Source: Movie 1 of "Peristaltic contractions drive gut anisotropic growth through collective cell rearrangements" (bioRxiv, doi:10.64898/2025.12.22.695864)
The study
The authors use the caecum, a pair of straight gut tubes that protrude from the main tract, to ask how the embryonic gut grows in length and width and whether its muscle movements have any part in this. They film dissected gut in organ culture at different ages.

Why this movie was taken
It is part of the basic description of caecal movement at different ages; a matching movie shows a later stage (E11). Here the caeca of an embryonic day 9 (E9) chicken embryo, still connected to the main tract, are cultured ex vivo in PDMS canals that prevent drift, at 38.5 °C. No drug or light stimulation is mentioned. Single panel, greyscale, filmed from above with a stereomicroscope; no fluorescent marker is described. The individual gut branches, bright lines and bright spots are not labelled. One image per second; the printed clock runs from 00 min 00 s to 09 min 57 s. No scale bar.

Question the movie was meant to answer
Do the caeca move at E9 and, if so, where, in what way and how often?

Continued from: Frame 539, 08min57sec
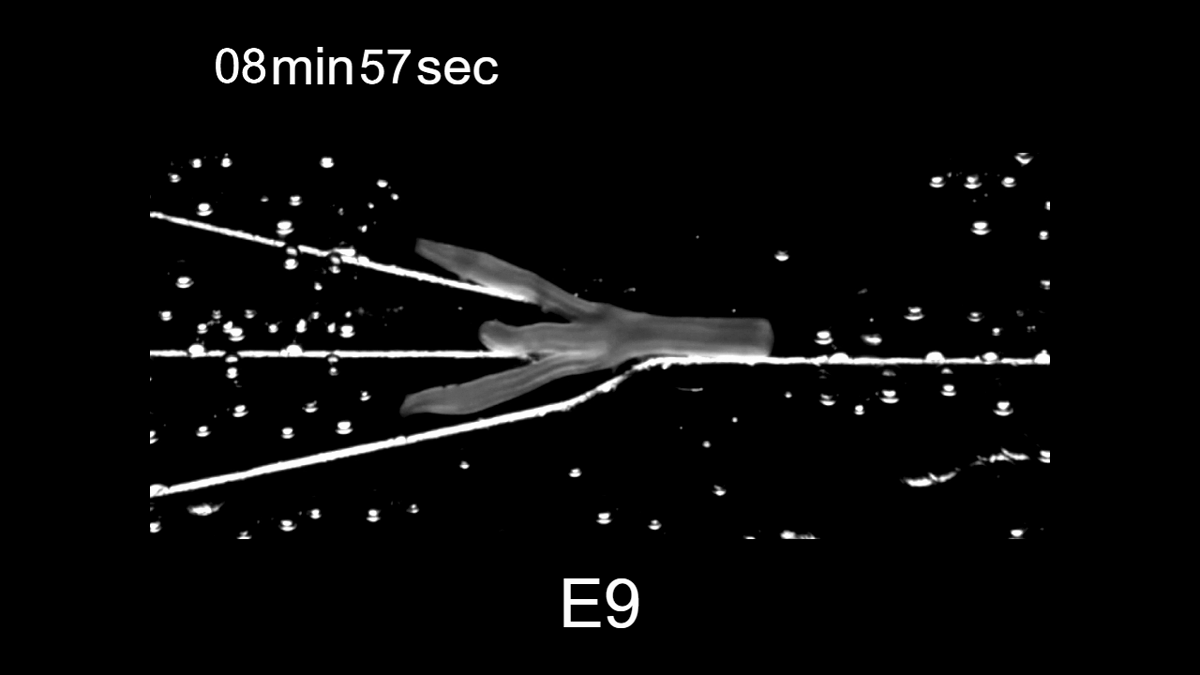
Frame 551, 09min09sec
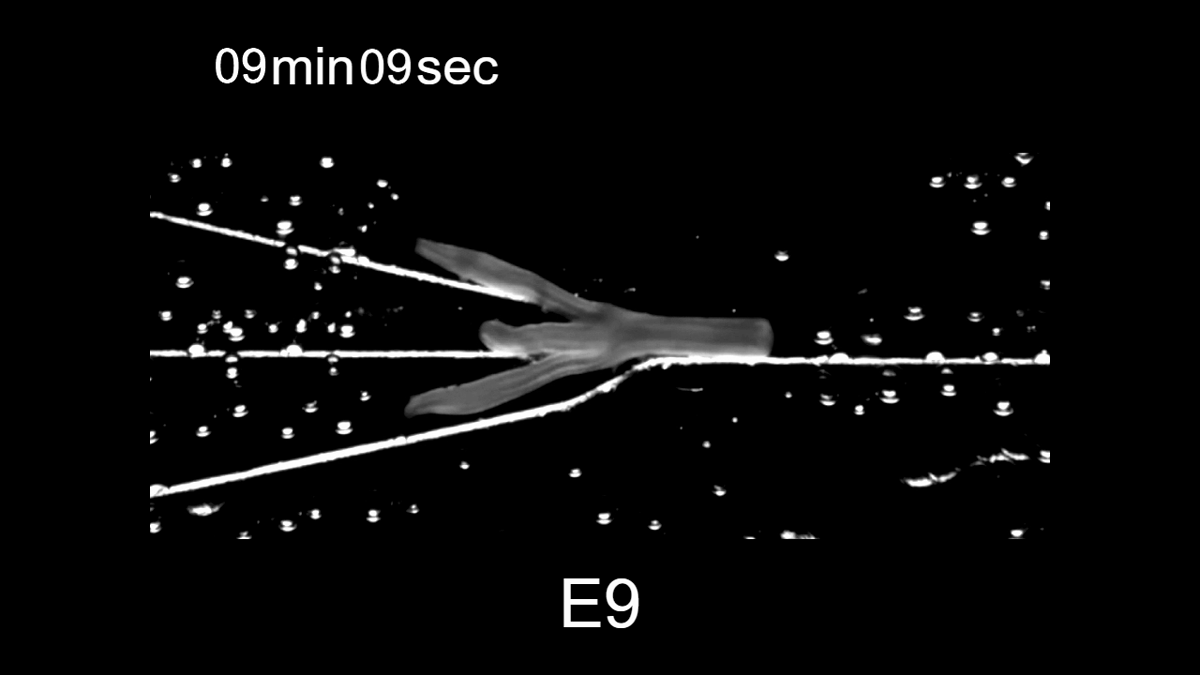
The lower caecum relaxes after its ring has reached the junction. The blind end draws back toward the junction mostly between 8 min 57 s and about 9 min 03 s, then barely moves up to 9 min 09 s, while its width stays constant. As in earlier cycles, muscle force probably falls within seconds and the lengthened wall recoils. The early, quick retraction followed by a near standstill fits a spring-like return damped by tissue and fluid.

No new ring is seen in either caecum, so this is the quiet part of the cycle for both. The upper caecum's tip has returned close to its resting position.

The ileum is contracting meanwhile. The ring that tightened near mid-length is still present as a strong pale band with a dip in the free wall, and it broadens slowly toward the junction, far slower than the fast run of a caecal wave. A faint band in the hindgut moves toward the junction over the same seconds. Activity in the main tract therefore does not depend on the caeca being active, and it excites no wave in them here.

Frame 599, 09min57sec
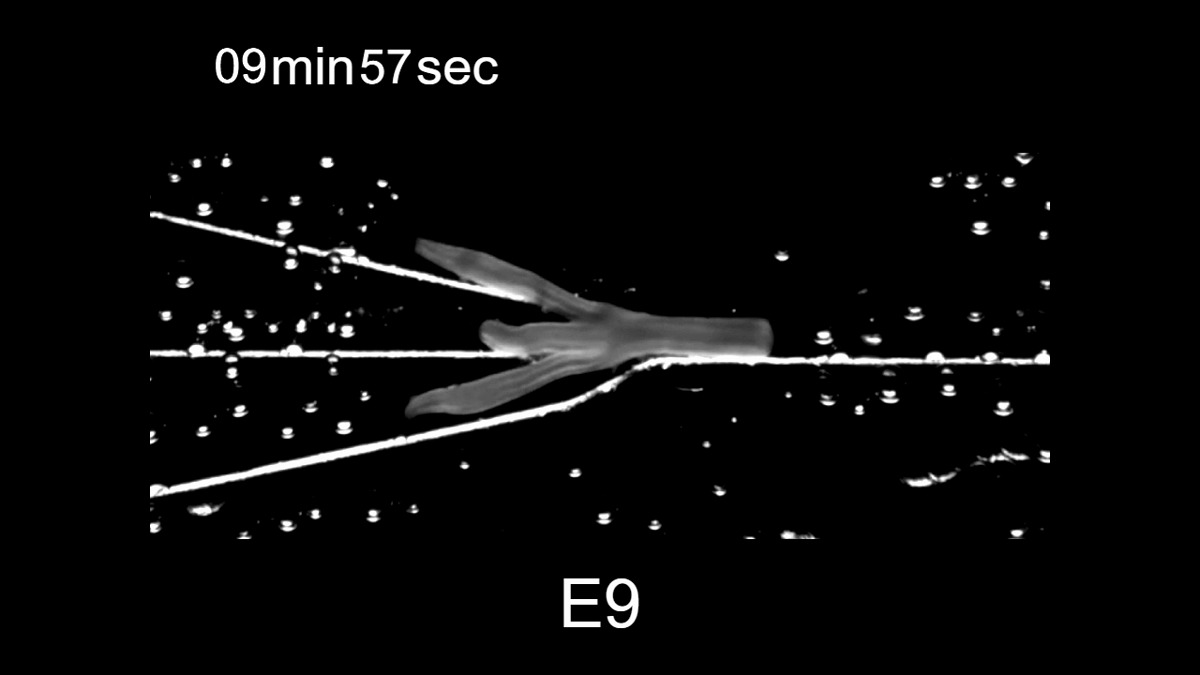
Both caeca begin another cycle behind their blind ends, but the movie ends before either ring reaches the body. In the upper caecum the outer wall dents from about 9 min 28 s and the dent creeps inward. In the lower caecum a narrowing of about 5% appears near 9 min 35 s and has moved roughly half a caecal width inward by 9 min 57 s. The tips hardly move. Earlier inward waves crept for 20 to 25 s before their fast run, so this one is on time, not weak. The ileal ring drifts toward the junction and fades by about 9 min 30 s, and a faint band reappears in the hindgut.

Overall, both E9 caeca contract without added stimulus. The lower caecum carries seven waves, five from near the blind end to the junction and two the other way, at intervals of about 45 s to two and a half minutes. The upper caecum carries five waves outward from the junction to about mid-organ and a weak, slow ring from its blind end roughly once every 65 to 95 s. Rings crawl near the tips and run fast in the body. The ileum and hindgut are also active. Whether nerves contribute cannot be judged from this movie.

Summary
Both caeca behave as blind muscular tubes crossed by rings of constriction that can start at either end. In the lower caecum the ring narrows the tube by about 5 to 7%. Waves cross from junction to near the blind end at about 01:02 to 01:16 and 06:19 to 06:50. They cross from near the blind end to the junction ending at about 02:35, 03:37, 04:32, 05:37 and 08:51, and another begins near 09:35. Inward rings creep for 15 to 25 s in the outer part, then run through the body in seven to ten seconds. Only that run pushes the tip outward, by up to a fifth of a caecal width; the blind end keeps its width, so it is carried by the lengthening body and is not squeezed. The tip then recoils over tens of seconds. The upper caecum's neck fires at about 00:26, 03:08, 04:56, 06:19 and 08:00, each wave running outward to about mid-organ, and weak rings creep inward from its blind end roughly once a minute. The ileum carries slow bands until about 05:40 and again from 08:48. The hindgut carries faint bands, with a run away from the junction about every 15 s from roughly 06:10 to 08:50.

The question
Yes. In this specimen both E9 caeca move without added stimulus, by travelling rings. Waves begin beside the junction and in the distal part near the tip. The lower caecum carries seven full-length or nearly full-length waves in ten minutes, five inward and two outward, spaced about 45 to 95 s apart except for one gap of about two and a half minutes (06:21 to 08:51). The upper caecum carries five outward waves 80 to 160 s apart, plus about nine weak distal rings. Direction is therefore not yet fixed, in line with the mainly bidirectional caecal waves reported at E8 and the mainly junction-to-tip waves at E12 [PMC8874353]. The outline of the upper caecum is partly hidden by the canal edge, so its waves may reach further than seen. One specimen cannot show what is typical.

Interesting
1. Rings crawl near the blind end, about a twentieth of a caecal width per second, and run at about a third of a width per second or more in the body, in both directions. Circular muscle reaches the caecal tips last, from about E8.5 [PMC12680748], so weak coupling or immature muscle there is a likely cause. The change of speed is clear; the cause is a guess. Test: calcium imaging along the caecum with a gap-junction blocker, and speed profiles at later ages.

2. Each circular squeeze lengthens the caecum for a few seconds, whichever way the ring runs. This fits narrowing at constant tissue volume, with longitudinal muscle not needed. The lower tip ends about a tenth of a caecal width further out at 09:57 than at 00:00, which could be residual tone, viscoelastic creep or tilt; growth seems unlikely in ten minutes. Moderately sure of the first part, low confidence in the second. Test: relax the muscle with nifedipine and see whether extra length remains, then compare long cultures with and without contractions.

3. The two caeca fire their junction ends together only once (06:17 to 06:21) and otherwise separately, and inward waves reaching the junction do not start one in the partner. In the upper caecum, outward and inward rings seem to cancel where they meet (about 06:25). This suggests independent sites in excitable muscle, with little coupling at the base. Low to moderate confidence. Test: film many pairs, and stimulate one caecum or separate the two to see whether the other's timing changes.

